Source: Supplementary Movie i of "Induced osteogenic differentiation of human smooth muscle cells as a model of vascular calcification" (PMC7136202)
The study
The authors isolate smooth muscle cells from diseased human arteries, compare them with commercial cells from a healthy coronary artery, and test how culture media (VascuLife, DMEM, M199) affect their markers, contractility, proliferation and ability to calcify.

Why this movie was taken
It belongs to a contractility assay in which cells are stimulated with 10 µM carbachol and filmed for 15 min at 37 °C and 5% CO2. Movies a–f show cells in their own expansion medium; g–j show donors ID3–6 after one passage in VascuLife. By that order, this is most likely donor ID5 (patient-derived, diseased artery; first expanded in M199), filmed in VascuLife; the caption does not name the donor. Single transmitted-light view, greyscale, no fluorescent marker. The printed clock runs from 0 to about 14 min; about 29 distinct frames, so roughly 30 s apart (inferred). Scale bar 500 µm. Whether the first frame precedes carbachol addition is not stated.

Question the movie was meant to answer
Do the cells change in shape or area during carbachol exposure, and if so, which cells, when and how much?

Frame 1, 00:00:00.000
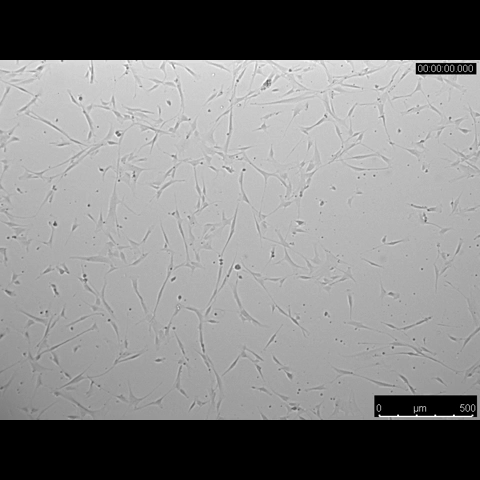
These are human arterial smooth muscle cells, probably from a diseased artery, growing as separate adherent cells without the matrix, endothelium and neighbouring layers of the vessel wall. In smooth muscle with functional muscarinic receptors, carbachol typically acts through Gq and IP3 to release stored calcium. Calcium-calmodulin then activates myosin light-chain kinase, and myosin pulls on actin filaments anchored at focal adhesions, while RhoA/ROCK can sustain the force by restraining myosin phosphatase. The assay asks whether that chain still works, since smooth muscle cells in culture often lose contractile proteins and receptors as they shift toward a proliferative, migratory state. A responding cell should shorten, draw in its processes or lose area, but one held firmly by its adhesions could build tension without changing shape.

At clock zero the cells are spread and subconfluent, with bare substrate into which edges could retract. Most are slender spindles, roughly 100–300 µm long, with tapered processes; some meet end to end in chains, and a few are broad, thin or several-armed. That mixture suggests varied spreading and perhaps phenotype, but shape alone cannot establish contractile competence. The scattered compact, dark bodies are probably rounded or dying cells and debris, already present here. This is the reference state, though not certainly a pre-drug one.

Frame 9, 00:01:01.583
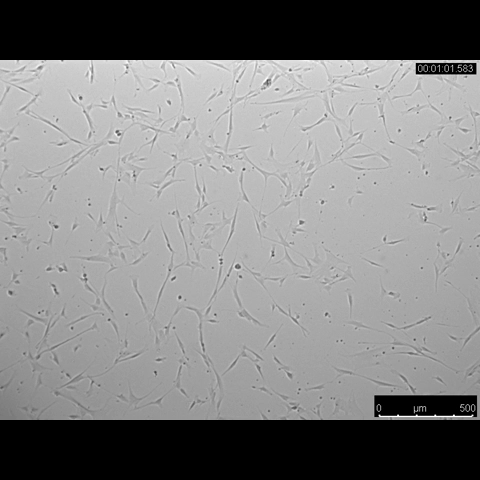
The smooth muscle cells are already pulling on one another in the first minute, and the pull shows where a link or adhesion gives way. In the upper left, two cells that met end to end have parted: one has shrunk into a compact, dark wedge, and the other ends in a free tip. In the chain left of centre, a pale, spread segment has gathered into a narrow, dark spindle. Toward the left side, a tapered cell has shortened from roughly 43 to 32 µm, leaving a small remnant where its tail ended, and its neighbour is denser. A small several-armed cell right of centre and a cell at the left edge have also drawn in. Most other long spindles and chains keep their length and attachments.

One minute is fast for ordinary migration but fits myosin-driven contraction through the calcium-MLCK route. The uneven response may mean cells differ in receptors, contractile proteins or grip. It is not proof of a carbachol effect: loose bodies are drifting and settling, so the liquid was probably disturbed shortly before clock zero, and strong flow alone can shrink vascular smooth muscle cells through ROCK over 30 min (PMC5304191). Spontaneous retraction could also look the same.

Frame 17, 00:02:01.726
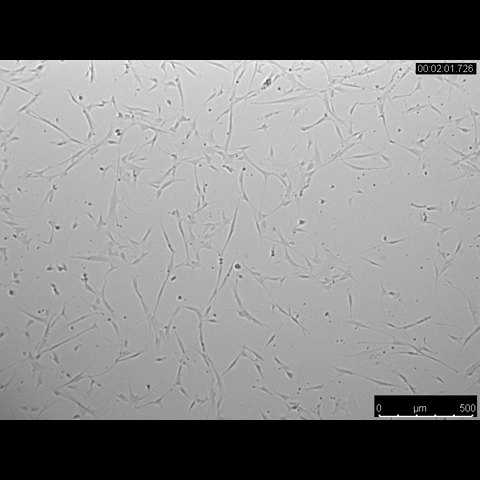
The smooth muscle population changes less in this minute, but tension keeps acting on a few cells and links. At the top left, a second cell-to-cell link has parted: one cell's joined end has pulled back into a dense tip, leaving bare substrate before its former partner. In the parted upper-left pair, the freed tip now touches a small neighbour, so a released process can make contact again. The left cluster is still rounding slowly. One small, short-armed cell near the left edge also looks slightly more condensed. Most other spindles, chains and broad, thin cells keep their length.

A long spindle near the centre is straightening while both ends hold, its bow falling from roughly 14 to 11 µm. A cell that pulls harder between fixed adhesions should straighten without shortening much, so this is probably the hidden tension the assay could otherwise miss. The timing would fit calcium-driven contraction and then ROCK support, although relaxation after disturbed flow or a shifting side contact could also straighten a cell. Most cells may lack a working muscarinic response, or may be pulling against firm adhesions. Loose dark bodies still shift while nearby cells stay put, so that movement is drift.

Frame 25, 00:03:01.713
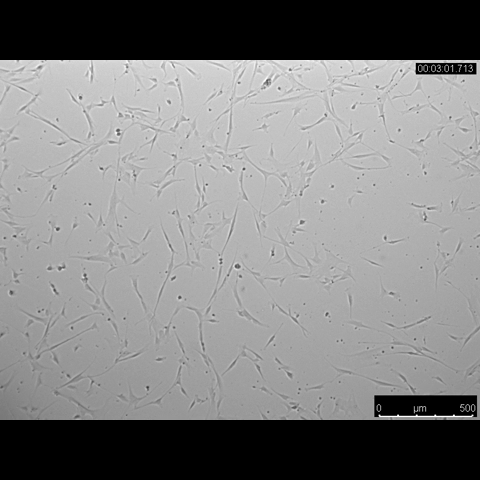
One spindle among the chains toward the upper right has let go at its lower end and pulled in within this minute, while most smooth muscle cells hold their shape. Its dark body has shortened from roughly 55 to 44 µm and moved about 20 µm toward the end that still holds, and the tail that ran to the chain below is gone. The neighbouring chain stays in place. The long spindle near the centre has straightened further, its bow now about 9 µm, with both ends still attached. The left cluster continues to round slowly, and the small cell near the left edge keeps its short arms and has not shrunk further.

Movement toward the remaining grip suggests that the spindle carried tension before its lower adhesion or contact failed. The straightening cell shows what the same tension may look like when both ends hold. Calcium-driven contraction usually develops within seconds to a few minutes, so this early period is when a carbachol response would be expected, yet there is no population-wide shortening. Weak muscarinic signalling, low contractile protein content or firm adhesions could each explain that, and a single failing spindle could occur without the drug.

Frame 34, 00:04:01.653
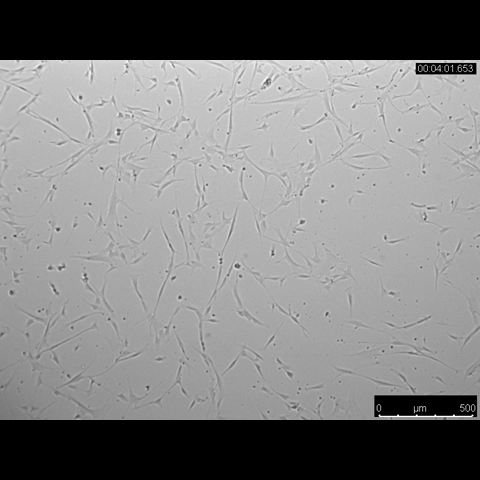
One more small smooth muscle cell has contracted or lost its grip, while the rest of the population holds its shape. Among the spindles right of centre in the upper part of the culture, a short tapered cell has drawn in its thin ends and become a compact, dark oval, with its neighbours unmoved. The culture was not sampled within this minute, so the collapse may have been gradual or abrupt.

Myosin pulling the cortex inward as end adhesions release would produce this rounding. Carbachol could drive it through calcium or ROCK, but spontaneous detachment, early cell death or rounding before division could look the same. The long spindles, end-to-end chains and broad cells keep their length and contacts, and the cells that drew in earlier stay compact. Isolated retractions are therefore still occurring after the first minute, but their scattered timing fits cell-by-cell loss of adhesion at least as well as a synchronous muscarinic response.

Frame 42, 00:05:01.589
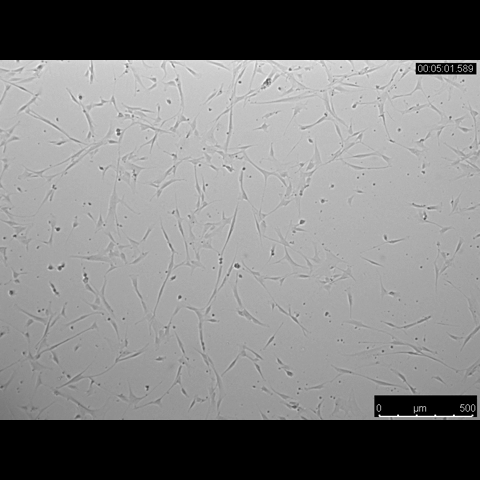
The smooth muscle cells mostly hold their shape through the fifth minute. The exception is the left cluster, where a spiky cell continues to smooth and round. Near the centre, the long spindles keep their tapered tips and end-to-end contacts, the spindle that straightened earlier stays straight, and the branched and broad, thin cells keep their arms and margins. The compact oval cell among the upper spindles stays small and its neighbours do not follow, so there is no sign of contraction spreading from cell to cell.

In responsive smooth muscle, the first calcium peak would usually have passed by now, leaving any force to sustained calcium entry and ROCK-restrained myosin phosphatase. Steady outlines fit weak muscarinic coupling: contraction to cholinergic agonists is typical of coronary arteries but not of most other arteries (PMC8873054), and the origin of this artery is not stated. They also fit myosin tension balanced by adhesions. In a human bladder smooth muscle line, carbachol raised calcium, but the authors judged its pull too weak to overcome attachment to the dish (PMC5648286). At this magnification a shortening of a few micrometres could go unseen, and ordinary crawling would barely show in one minute, so the stillness does not mean the cells are inactive.

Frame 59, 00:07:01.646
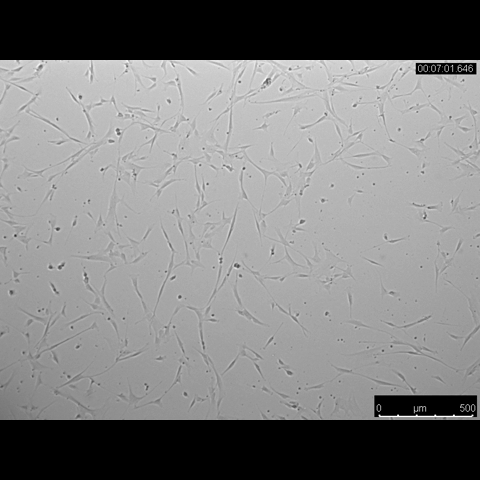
A link between two long smooth muscle cells fails between the sixth and seventh minutes, and several small cells draw in. In the upper-left strand, two cells running side by side were joined near their far ends at six minutes. The joint has now opened by roughly 50 µm, and one cell's freed foot is narrowing. In the lower left, a pale, isolated cell has become a small dark body. Below the chains, a short tapered cell beside a branched one has rounded up. A third, small-bodied cell with a long thin tail, left of the broad cells, looks denser, though its tail persists. A minute earlier, between five and six minutes, a star-shaped cell right of centre had pulled in, and a dark cell in the upper left had changed shape and let go on one side. Most other spindles, chains and broad cells hold.

That speed suggests myosin tension pulling in cells as weak adhesions or contacts give way, with thickening making them darker. Sustained ROCK activity downstream of carbachol could supply the tension, but retraction this late and scattered no longer tracks the first calcium rise. Spontaneous detachment or early cell death remains as likely, and without an untreated comparison this movie cannot separate them.

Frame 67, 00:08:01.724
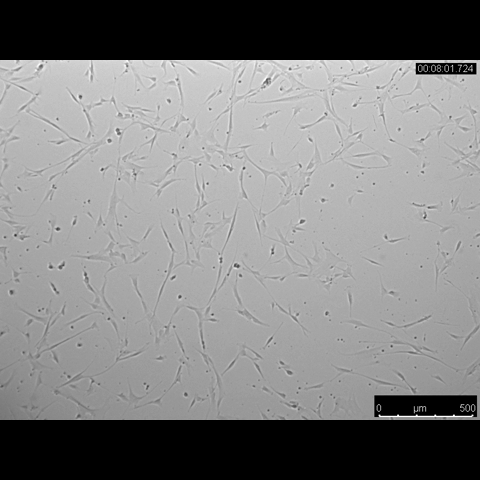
Smooth muscle cells keep retracting one at a time. Near the left edge, a pale, broad cell in a loose group has collapsed into a dark, irregular mass beside a round body that was already there. The isolated lower-left cell that had already drawn in is now rounder, and a short, dark body beside the compact pair at the upper left has gone from oblong to nearly round. In the upper-left strand, the foot freed in the last minute has narrowed and darkened, while its former partner is smoothing its edge. A long spindle left of centre, below the broad cells, has begun to darken along its length. Most other spindles, chains and branched cells hold.

The lower-left cell suggests that some retractions proceed in steps: myosin tension first pulls in the thin margins, then the cortex rounds the body as its last adhesions release. The freed foot fits the same sequence in a cell that stays attached elsewhere. Carbachol-sustained ROCK activity could supply that tension, but so could early cell death or spontaneous detachment. With most neighbours unmoved at eight minutes, the outcome probably depends on how firmly each cell is held more than on a shared, synchronous muscarinic response.

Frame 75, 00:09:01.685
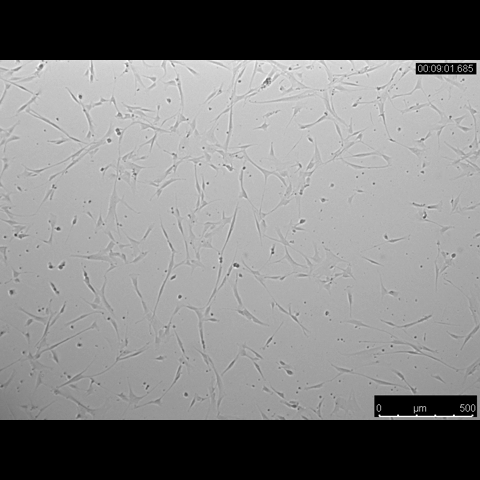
One spindle-shaped smooth muscle cell has collapsed into a rounded body within this minute, the clearest single-cell shortening of this interval. It lies on the right of the culture, beside a slender, long-tailed neighbour. At eight minutes it was a dark, tapered spindle, very roughly 100 µm long with its tail. Now it is a compact body about 25 µm across, resting near the lower end of where the spindle lay, while the neighbour keeps its length. The off-centre position suggests that the far end let go first and tension pulled the cell toward the adhesions that still held.

Other cells narrow without letting go completely. The branched cell near the bottom, beside the cell that rounded at seven minutes, has drawn in its side foot and become a slim, darker spindle. In the lower left, another small cell is losing its side arms, and the spindle left of centre below the broad cells has darkened further. Drawing in thin margins while the main ends hold would thicken a cell without much shortening, as expected if cortical and myosin tension rises or side adhesions weaken. Carbachol-sustained ROCK activity, baseline contractility and early death remain possible, and most cells elsewhere hold their outlines.

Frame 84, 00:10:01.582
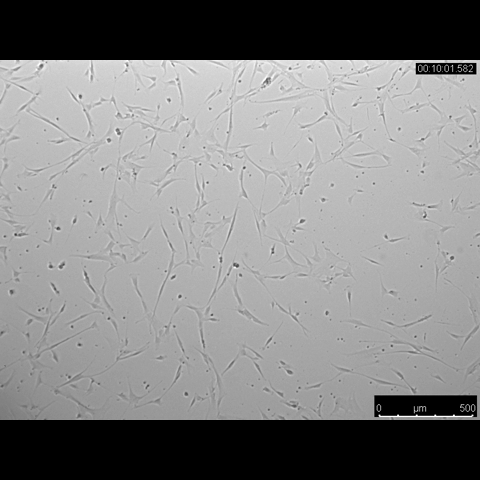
Several smooth muscle cells continue to narrow and thicken through the tenth minute, without a coordinated shortening. One narrow, long-tailed cell in the right half of the culture has become clearly denser: its dark body has moved about 10 µm away from its tail and widened, while the tail stays in place. The lower-left cell that was losing its side arms is now a dark spindle, and the dark mass in the loose group near the left edge keeps compacting. The spindle that collapsed on the right has slid roughly 15 µm further, so it is probably only loosely attached. The long curved chain in the upper left, the broad branched cell below it and most other spindles keep their main tips.

The oval cell that rounded among the upper spindles is longer again, roughly 35 µm compared with about 26 µm soon after it collapsed. It has not regained its original length, but a dying or fully detached cell would not be expected to lengthen, so at least this retraction was partly reversible.

Calcium signalling alone would be expected to act early, so this slow thickening fits sustained ROCK tension or gradual loss of side adhesions better. The movie cannot tell those apart.

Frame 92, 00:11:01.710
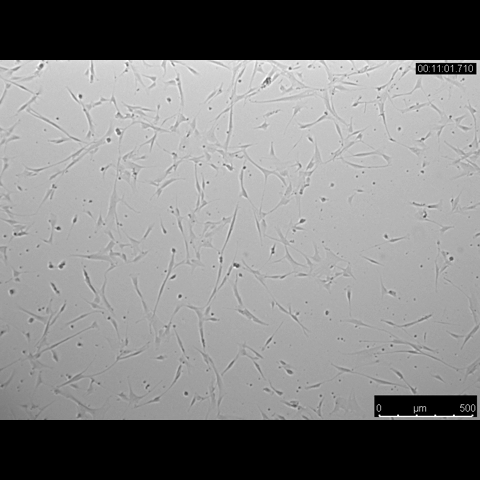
One end-to-end chain of smooth muscle cells has come apart within this minute, while most other spindles and chains hold. Left of centre, the upper cell of the chain reached the lower cell at ten minutes. It is now a short tapered body near its old upper end, its dark part cut from roughly 58 to 39 µm. The lower spindle keeps its far tip, but its upper end has become a compact, dark knob, which probably includes the dark segment that had joined the two. Bare substrate of very roughly 80 µm lies between them.

Parting in opposite directions suggests that myosin was already pulling on both sides of a shared contact or nearby adhesion, and its failure let each side shorten toward its remaining grip. This supports the idea that long, still cells can hold hidden tension, and resembles the links that failed in the upper left earlier. Carbachol-sustained ROCK activity could have raised that load, but baseline contractility or weakening adhesion fits equally well.

Elsewhere, a broad, pale cell in the lower left has rounded into a dark body, and a small, broad-footed cell in the lower right has condensed. No neighbouring chain follows, so these remain local failures rather than a coordinated response.

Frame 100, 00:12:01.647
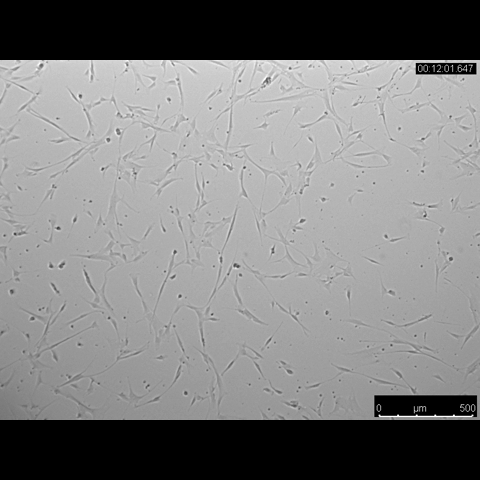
Another smooth muscle cell has lost its grip at one end within this minute, while most of the population holds its length. On the right, below the short beaded cell, a cell whose thin process ended in a broad, pale foot has drawn that foot into a compact, dark knob, leaving the process in place. Myosin probably pulled in the thin margin as its adhesions released, so the retraction affected one part of the cell rather than collapsing the whole of it.

Both sides of the chain that parted earlier are still pulling back. The dark knob on the lower spindle has moved about 11 µm toward the far end, and the upper cell about 8 µm the other way. A fast separation followed by slow creep would fit elastic recoil, then active contraction or gradual peeling of adhesions. When single stress fibres are cut in other cells, recoil is fitted as a curve that levels off, and most of it is followed within 80 s (PMC4559901), so creep lasting longer would need more than simple recoil. Neither change spreads to neighbours. Carbachol-sustained tension and spontaneous detachment both remain possible.

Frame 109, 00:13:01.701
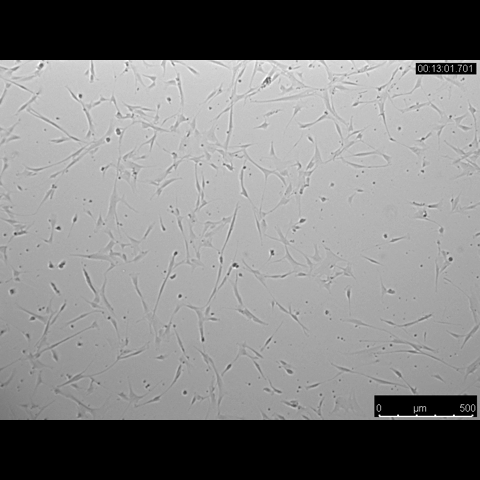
Several more smooth muscle cells have drawn in, while the surrounding spindles and most branched cells keep their length. Just right of centre, a cell with thin processes at both ends has lost its upper one. Its body has shortened to a dark mass about 35 µm long, nearer the lower process, which persists. Above and to the right of it, a small tapered cell beside a compact dark body has pulled in its tail and become nearly round. In the lower centre, the downward arm of a branched cell has let go of the spindle below and ends in a dark knob, with a fine thread left in the gap. Nearby, a tapered cell joined to another branched cell has shortened from roughly 63 to 47 µm and now hangs from it by a thin strand.

Each pattern suggests that myosin or elastic tension pulls the cell toward the grip that remains once one end weakens. The knob on the first broken chain has crept another 10 µm or so, and its upper partner is still withdrawing, so slow shortening follows the initial separation. Thirteen minutes in, failures are still local, fitting gradual adhesion loss at least as well as carbachol-sustained ROCK tension.

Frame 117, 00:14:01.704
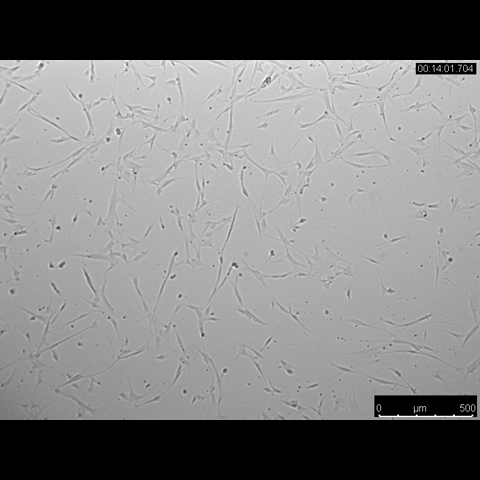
The pull inside these smooth muscle cells has broken another end-to-end link. In the lower centre, the tapered cell that hung from the left arm of a branched cell by a thin strand has separated and rounded into a dark body roughly 30 µm across. The branched cell's arm now ends short of it, over bare substrate. Probably the contact or nearby adhesions failed, and myosin and cortical tension gathered up the less firmly held cell while its partner kept its other arms. The shortening of the last minute came before the break, so tension seems to have built or grip to have weakened gradually.

The neighbouring downward arm that let go last minute is still shortening: its dark knob has moved roughly 25 µm toward its cell body. In the first broken chain, the lower knob has nearly stopped, moving only about 3 µm, while the upper cell has shortened further to a body about 24 µm long.

Most spindles and broad cells hold their outlines to fourteen minutes. The movie shows scattered, mostly lasting retractions rather than a population-wide contraction. Carbachol may have added tension, but cell-by-cell adhesion failure or early death explains the timing equally well.

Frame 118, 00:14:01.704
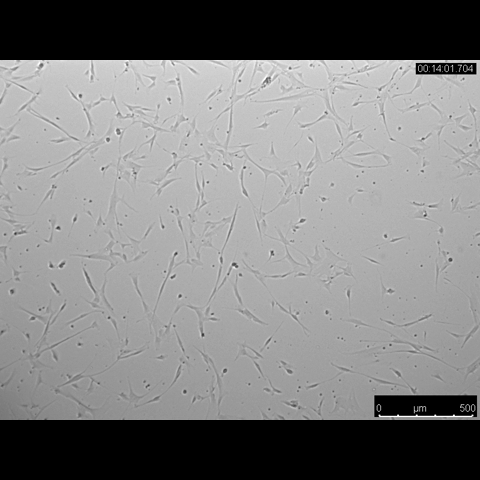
The smooth muscle cells show no change here because no time has passed: the clock still reads 00:14:01.704, and every spindle, chain and rounded cell is where it was. This is the last recorded moment held on screen, so the stillness is not evidence that the cells have relaxed, stabilised or stopped retracting.

The end state therefore stands as already described. Most long spindles and broad cells remain spread, while a scattered minority have rounded up, narrowed, lost a process or parted from a neighbour. Retracted cells mostly stay compact, with partial re-lengthening clear in only one. Those failures suggest that at least some cells carry myosin or elastic tension that shows mainly when an adhesion or contact gives way. Whether carbachol raised that tension through calcium or ROCK cannot be decided from this movie alone; an untreated or pre-drug recording, or a direct measure of force or calcium, would be needed.

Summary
Arterial smooth muscle cells shorten when myosin pulls on actin anchored at adhesions. Carbachol would be expected to raise that pull through muscarinic receptors, calcium and ROCK, but this movie shows shape only, once a minute, and not receptors, calcium or force. At clock zero the cells are spread as spindles, end-to-end chains and broad cells. Within the first minute a minority draw in and an upper-left link parts; a second link fails by 2 min. Between 1 and 3 min a long central spindle straightens with both ends attached. Change is least around 4 to 5 min. Then small cells draw in by 7 and 8 min, a joint in the upper-left strand opens by 7 min, and several spindles and branched cells narrow and darken from 8 min. A right-hand spindle collapses by 9 min, a chain left of centre parts by 11 min, and further links fail in the lower centre by 13 and 14 min. Retracted cells mostly stay compact. Probably tension became visible shortening wherever an adhesion or contact weakened.

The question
Partly answered. Some cells do lose length and apparently area, but there is no population-wide contraction. Comparing 0 with 2 min shows the left cells and the two parted upper-left links; 2 with 4 min shows a shortened upper-right spindle and an oval cell, whose body fell from about 45 to 26 µm. Comparing 8 with 12 min shows the collapsed spindle on the right and the parted chain, whose upper cell's dark body went from about 58 to 39 µm. Comparing 12 with 14 min shows the lower-centre failures. Rounded cells often end about 25–30 µm across. Most long spindles and broad cells hold. Area was not measured across all cells, so small shortening could be missed. Whether carbachol caused any of this is unanswered. Two companion recordings of other donors also show scattered retractions, but under carbachol as well, and none of the movies is described as untreated.

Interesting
1. Linked cells may carry load through their contacts. When the chain parts by 11 min, both sides retract in opposite directions. The lower knob then creeps about 11, 10 and 3 µm in successive minutes, which outlasts simple recoil. The separation and creep are clear; shared active tension is only moderately certain. Laser-cutting contacts on a traction-force substrate, with and without ROCK or myosin inhibitors, would test it.

2. A cell may reveal tension by straightening rather than shortening. The central spindle's bow falls from about 14 to 9 µm between 1 and 3 min, then changes slowly. The timing would suit a carbachol response, but it is one cell, and loose bodies settling until about 4 min suggest recently disturbed liquid. Vehicle addition with the same handling, and atropine, would separate drug from flow.

3. Retraction is mostly lasting, but not always one-way. The oval cell that collapsed to about 26 µm lengthened to nearly 40 µm by 14 min. I am fairly sure of this single case; whether other cells are contracted, unattached or dying is unknown. Washout with longer filming, viability and caspase dyes, and adhesion imaging would tell.

4. Retractions appear cell by cell, and neighbours usually stay put. This could reflect variation in muscarinic receptors, contractile proteins or adhesion strength. The unevenness is clear, the explanation a guess. Calcium imaging with carbachol, then staining the same cells for MYH11, M3 receptor and vinculin, would show which property predicts retraction.

